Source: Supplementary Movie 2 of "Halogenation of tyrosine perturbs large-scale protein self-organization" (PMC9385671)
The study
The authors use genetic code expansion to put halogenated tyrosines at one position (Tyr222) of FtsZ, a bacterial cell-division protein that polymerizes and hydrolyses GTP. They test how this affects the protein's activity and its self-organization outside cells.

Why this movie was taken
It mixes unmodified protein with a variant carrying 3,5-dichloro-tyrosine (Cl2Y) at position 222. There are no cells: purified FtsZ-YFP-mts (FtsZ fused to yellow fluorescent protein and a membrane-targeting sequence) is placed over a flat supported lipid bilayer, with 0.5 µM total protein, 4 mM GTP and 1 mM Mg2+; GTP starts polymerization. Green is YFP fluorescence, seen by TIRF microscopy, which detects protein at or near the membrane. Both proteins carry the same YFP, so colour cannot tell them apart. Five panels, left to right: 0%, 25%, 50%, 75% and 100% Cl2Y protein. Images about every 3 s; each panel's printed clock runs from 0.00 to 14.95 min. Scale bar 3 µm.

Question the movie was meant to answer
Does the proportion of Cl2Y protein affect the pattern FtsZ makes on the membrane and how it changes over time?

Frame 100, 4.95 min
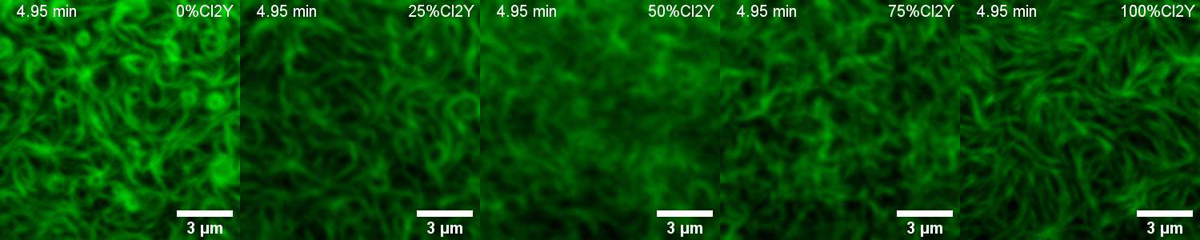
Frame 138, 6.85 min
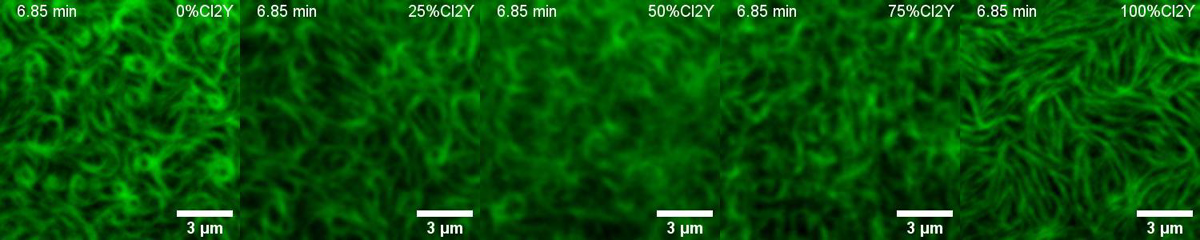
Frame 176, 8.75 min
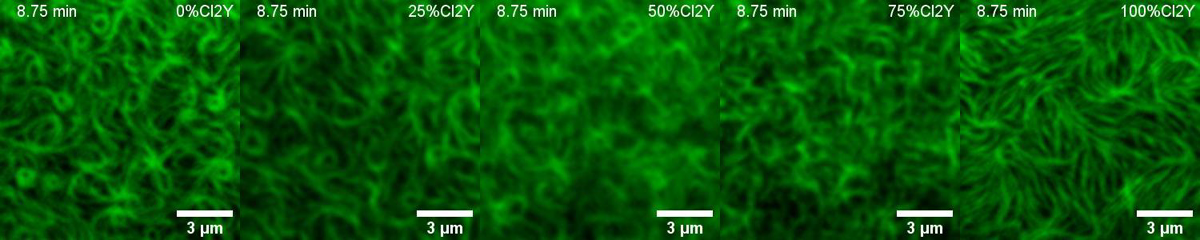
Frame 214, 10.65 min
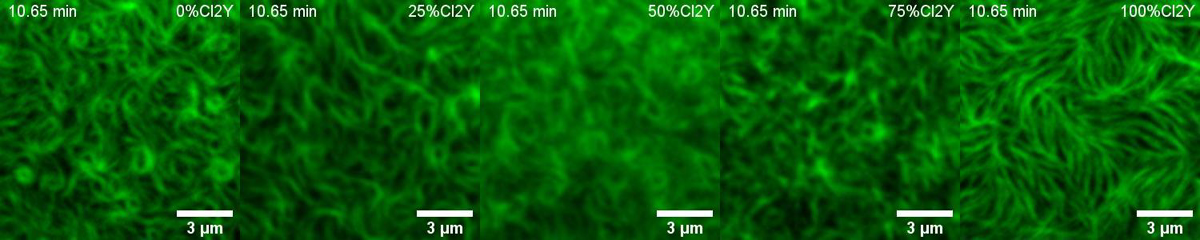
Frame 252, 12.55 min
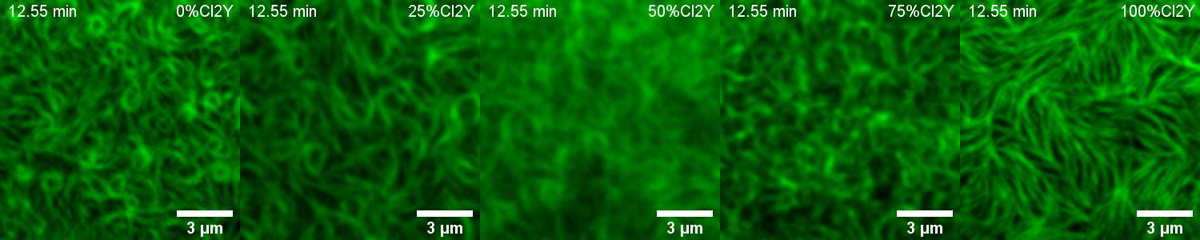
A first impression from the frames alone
Pure Cl2Y filaments hold a nematic-like orientation map for minutes while individual strands are replaced. Seen: from about 3.4 min gently bent strands lie side by side in streams that meet at angled or fan-like points. Much of that layout is still recognizable at 14 min, although single strands change within about a minute. No clear rings form even at high coverage. Known: stiff, crowded filaments can align like liquid crystals, and treadmilling FtsZ normally curls into rotating rings on bilayers. Inference: new filaments may be templated by the direction of their neighbours, so the pattern stores orientation longer than its polymers last. Lower curvature or altered lateral contacts could do this without turnover being blocked.

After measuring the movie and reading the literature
Drift exaggerates strand replacement beneath a lasting pattern
In one recording of a dichloro-tyrosine FtsZ layer, the map of strand directions lasts for minutes, but strands seemed to vanish faster than they do because the image slid by about one micrometre; after correction most strands outlast a minute, although most are lost by seven minutes.

Two needed tests could not be run: subunit lifetime in this field, and an independent Cl2Y recording. The other movie's Cl2Y panel is the same recording. Everything about Cl2Y therefore rests on one field, and the idea that strands template one another is untested.

What is seen first is a lasting layout. Pure Cl2Y FtsZ forms gently bent strands side by side, meeting at fan-like points without clear rings. Local direction remains correlated at 0.48 after 7 min, against at most 0.09 in the other four panels, and near zero in shifted nulls. Defects recur in place more often than chance, though about two thirds do not match after 5 min.

The strand claim needs correction. The whole panel slides 19-20 pixels, about 1 um, between 3 and 15 min, similarly in four of four quadrants. Because strands are closely spaced, this scrambles brightness but hardly changes coarse direction. Correction raises intensity correlation at 7 min from 0.01 to 0.28. Adding the same drift to the low-drift IY and I2Y panels creates the first reader's signature: brightness falls from 0.51 and 0.60 to about zero while direction stays at 0.42 and 0.33. Drift is thus sufficient to produce it.

Drift is not the whole story. It changes the 1-min value little, from 0.57 to 0.64. Tracking corrected strands, 52 of 70 last at least 1 min, contrary to replacement within a minute, but only 19 of 70 last 6.8 min. Wild type is similar, 11 of 43; yet coarse direction at 7 min is 0.60 in Cl2Y and 0.13 in wild type. Even with fine smoothing, direction exceeds brightness in Cl2Y (0.35 versus 0.28), unlike IY, I2Y and wild type. These results favour a weaker form of the claim. They do not prove replacement: splitting, merging, sideways movement and the varying focus of this panel can also end a track.

The paper reports absent rings, lower curvature and a FRAP half-time of about 13 s, so subunits exchange much faster than the layout changes. It does not plot orientation persistence. The nearest known case is a nematic layer of unmodified FtsZ-YFP-mts with no significant change after 10 min (PMC5979038); defects that outlast observation are also known (PMC10709145). What remains new is a Cl2Y example with measured persistence, and a modest open question of whether direction outlives strands.

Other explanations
1) Orientation outlives strands, with new strands guided by neighbours. For: 51 of 70 tracks lost by 6.8 min with coarse orientation 0.60; wild type loses a similar share of strands but also its orientation. Against: a track can end by splitting, merging, sideways movement or focus change rather than replacement; tracks were started only at well-ordered sites; one recording. About 20% that orientation truly outlives strands with guidance by neighbours; the guidance itself was not tested.
2) Frozen filaments. For: 19 of 70 strands last at least 6.8 min. Against: 51 of 70 do not, and the paper's FRAP for Cl2Y recovers in seconds (half-time about 13 s, Fig. 2h). About 7%.
3) Collective flow instead of stage drift. Against: equal displacement of quadrants with different strand directions. About 5%; strands would still be moved rather than replaced.
4) Fixed bright spots or uneven light. Against: orientation 0.47 at 7 min with the brightest 20% masked. About 3%.

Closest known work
Nearest: PMC5979038 (passages opened): unmodified FtsZ-YFP-mts at high surface density 'behaved as a nematic phase', with 'no significant change after 10 min'. Same: lasting aligned layer on a bilayer. Differs: unmodified protein and different Mg2+/GTP conditions. Left as new: the same kind of layer in Cl2Y protein, with measured orientation persistence.
PMC10709145 (passages opened): high-density and straight L169R FtsZ is nematic; defects typically persisted longer than observation. Differs: FtsA anchor, other mutant, AFM.
PMC6917738 (passages opened): ZapA makes straighter, more persistent bundles without slowing subunit exchange. Differs: crosslinker.
PMC11473364 (passages opened): treadmilling aligns filaments by dissolving misaligned ones; L169R leaves defects unresolved. This supplies a known mechanism alternative to templating.
PMC7986231 (passages opened): a caged tyrosine at Y222 gives a ring-less mesh. Differs: bulky cage with GTPase abolished.

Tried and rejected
Raw orientation-versus-intensity comparison rejected as evidence because of block drift. My earlier view that drift explains nearly everything, and that the gap disappears at fine scale, was weakened by strand tracking and by the fine-scale comparison with IY, I2Y and Y. Movie 1 Cl2Y rejected as replicate. Patchwise matching after correction: 0.46 and 0.44 at 5 and 7 min versus null 0.28 and 0.27. Injected drift was approximately recovered. Tracking without registration gives 52 of 72 at 1 min and 9 of 72 at 6.8 min. Time-mean subtraction is not a clean static test in a drifting movie. Not runnable here: single-molecule lifetime, FRAP in this field, electron microscopy, independent Cl2Y fields.

